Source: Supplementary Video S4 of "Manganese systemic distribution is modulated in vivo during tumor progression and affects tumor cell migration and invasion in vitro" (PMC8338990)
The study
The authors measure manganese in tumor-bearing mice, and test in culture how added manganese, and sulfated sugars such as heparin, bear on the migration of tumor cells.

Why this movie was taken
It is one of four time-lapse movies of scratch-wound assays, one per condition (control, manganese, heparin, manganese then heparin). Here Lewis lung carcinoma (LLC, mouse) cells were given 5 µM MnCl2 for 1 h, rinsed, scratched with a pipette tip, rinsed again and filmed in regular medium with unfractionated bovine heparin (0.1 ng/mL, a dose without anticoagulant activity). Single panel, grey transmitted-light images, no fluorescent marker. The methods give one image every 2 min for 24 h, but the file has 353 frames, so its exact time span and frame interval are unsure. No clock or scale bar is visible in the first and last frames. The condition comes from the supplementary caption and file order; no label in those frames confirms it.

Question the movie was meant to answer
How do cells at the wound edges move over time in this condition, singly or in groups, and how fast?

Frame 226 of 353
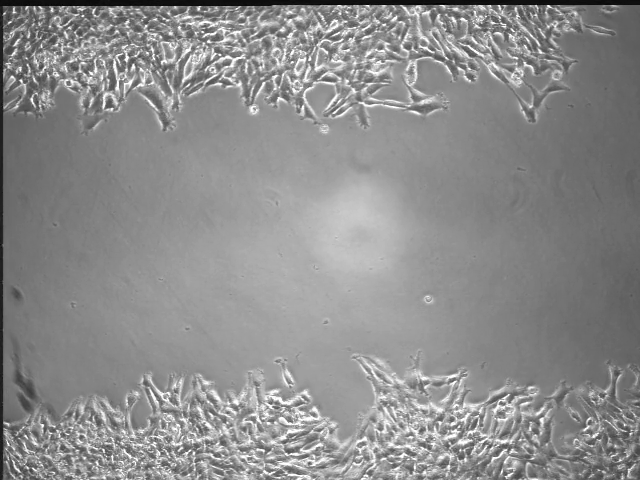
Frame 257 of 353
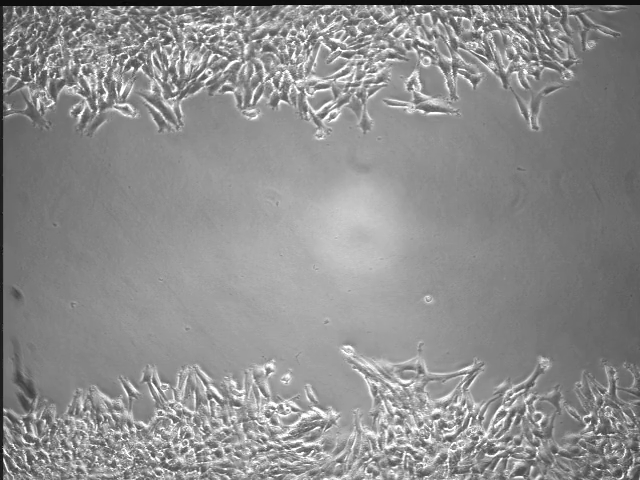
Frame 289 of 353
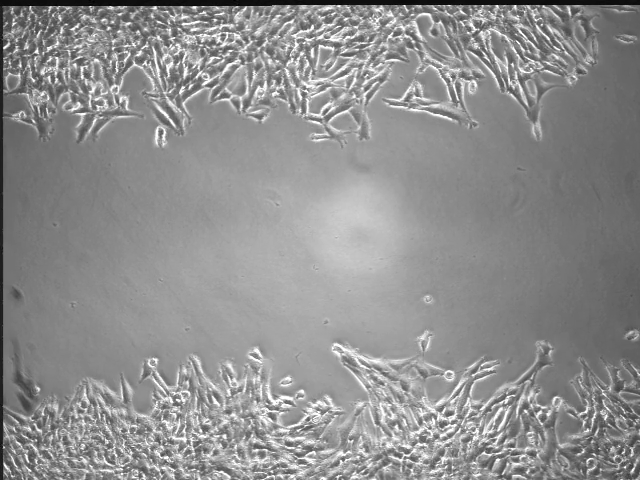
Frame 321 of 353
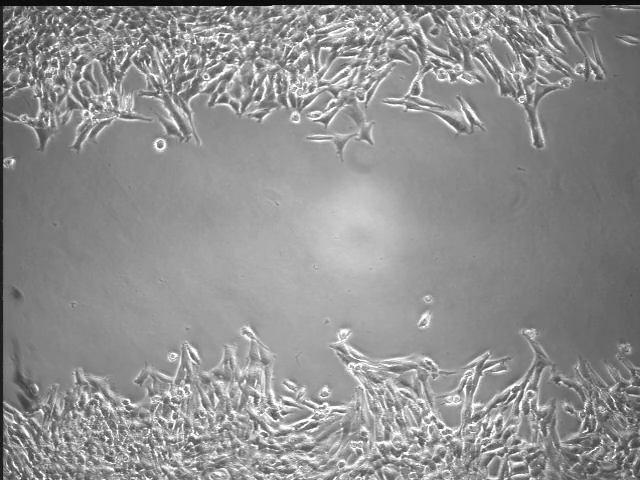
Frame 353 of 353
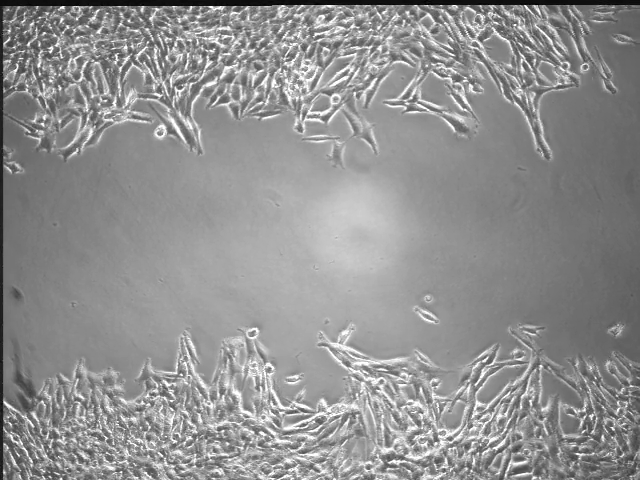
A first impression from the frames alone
A taut bridge fails just before its spanning cell becomes a mitotic-looking ball and divides. Frames: the bridge spans the recess at 272. By 282 it ends in a smooth ring-shaped cell, which stays a ring at 289 and is two equal touching bodies at 292. Earlier notes place the break at 278-279, within one frame. Established: cells entering mitosis disassemble most focal adhesions. Inference: mitotic entry may cut multicellular strands, so proliferation could release or break up fingers as well as fill the gap. The reverse order, tension snapping the link in a cell already due to divide, is also possible. This is one clear case.

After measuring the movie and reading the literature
Bridging cell rounds up, lets go, then divides
In one event at the edge of a wounded tumor-cell layer, a stretched cell linking two groups became a ball within one frame of letting go and then divided, which is what ordinary rounding before division would produce; most other broken links in the same movie involved no division.

The general claim fails first. If division were a main cause of broken links, most losses should lead straight into division. I searched movie S4 for enclosed gaps that opened into the wound and scored the clear cases: 1 of 5 losses did. In two others a strand let go within one frame, brightened and shortened, then stretched out again undivided. Released tip cells also stayed single. The count is a minimum, from one movie.

The single reported event is real. A slender cell joins a large column of cells to a neighbouring finger at the lower wound edge. Between frames 278 and 279 it becomes a ball and a gap opens. The ball stays smooth until 289, cleaves from 290 and is a pair at 292, with no focus, drift or splicing fault. The interval to cleavage is about 45 min if the movie spans 24 h.

Three details need correcting. The break is not clearly before the rounding: the bright-rimmed body shifts and enlarges over frames 264-274, and the last step coincides with the break. 'Taut' is unproven: near nodes moved less than 0.5 px at the break, while the tracker recovered injected 1 and 2 px shifts. A distant column tip moved 1.4 px, within its usual jitter. Finally, the gap is at first crossed by a thin thread, clear at 281-286 and near background by 290-296. My earlier average had overstated its persistence. A later process reached partway and withdrew, so the bridge was not rebuilt.

The likeliest account of this event, about 75%, is that the bridging cell rounded up for mitosis. Adhesion loss, margin retraction and retraction fibres at mitotic entry are established, as is stronger attachment to neighbours, matching a ball that stays on its left partner. Mitotic state before the break, and cause, are untested: there is no chromatin or adhesion marker and no mitosis block. Pulling loose of a cell already near division, or coincidence, remain possible. With an assumed 20 h cycle, one such match among five breaks would arise by chance about 17% of the time.

Three other movies gave no clear second case in a limited search. The paper does not report it in the passages read, Figures 4 and 8 or the supplement text. What is left as new is the setting, in one event.

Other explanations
A. The link pulled loose and a cell already near mitosis rounded: about 13%. For: two comparison strands let go within one frame and brightened without dividing; partial de-adhesion can round interphase cells (PMC10165398). Against: earlier shape change, no sustained recoil, ring followed by cleavage after a normal mitotic interval.
B. Chance coincidence: about 12%. If the cell cycle is about 20 h (assumed, about 300 frames), a given break has roughly 4% chance of preceding division by 11 frames, so about 17% that at least one of 5 would. One case cannot reject this statistically. Against: ball and break fall in the same frame interval, much closer than 11 frames.
C. Focus, drift or splice: under 1%.
D. Manganese or heparin effect: not testable from one event. Published Mn2+ treatment of HeLa inhibited rounding (PMC6122981).

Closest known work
Nearest: PMC7614879 (opened): cells rounding for mitosis keep retraction fibres, daughters respread along them, and oncogenic Ras severs fibres. Same: rounding, thread, division. Differs: no bridge between wound-edge fingers. Left as new: only the setting, one event.
PMC9106588 (opened): CDK1-cyclin B1 drives adhesion disassembly, margin retraction and retraction fibres in HeLa.
PMC6122981 (opened): adhesion loss starts in G2; Mn2+ inhibits rounding.
PMC10104879 (opened): mitotic cells weaken matrix but strengthen neighbour adhesion; fits the ball staying on its left neighbour.
PMC10165398 (opened): interphase rounding after partial detachment; supports rival A.
PMC4610218 (opened): zebrafish vessel cells divide without disrupting the network; a counterexample to a general rule.
PMC12410839 (opened): rupture of cells from invading strands; its model omits division.

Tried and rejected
Artefact: rejected. Recoil of a snapped tense link: not found at near nodes, with injected-shift control passed. Doublet-template search for more bridge mitoses: gave mostly spread cells and debris, cannot give a rate. Hole-opening search for other broken links: 16 hits, 12 after merging duplicates; it found the known event, but only at 294, and several hits were edge or segmentation flicker, so 5 is a minimum, not a census. Tip cell released at 285-290 as a second mitotic case: rejected, it stayed one cell. Thread persisting to the end and rebuilding the bridge: rejected.

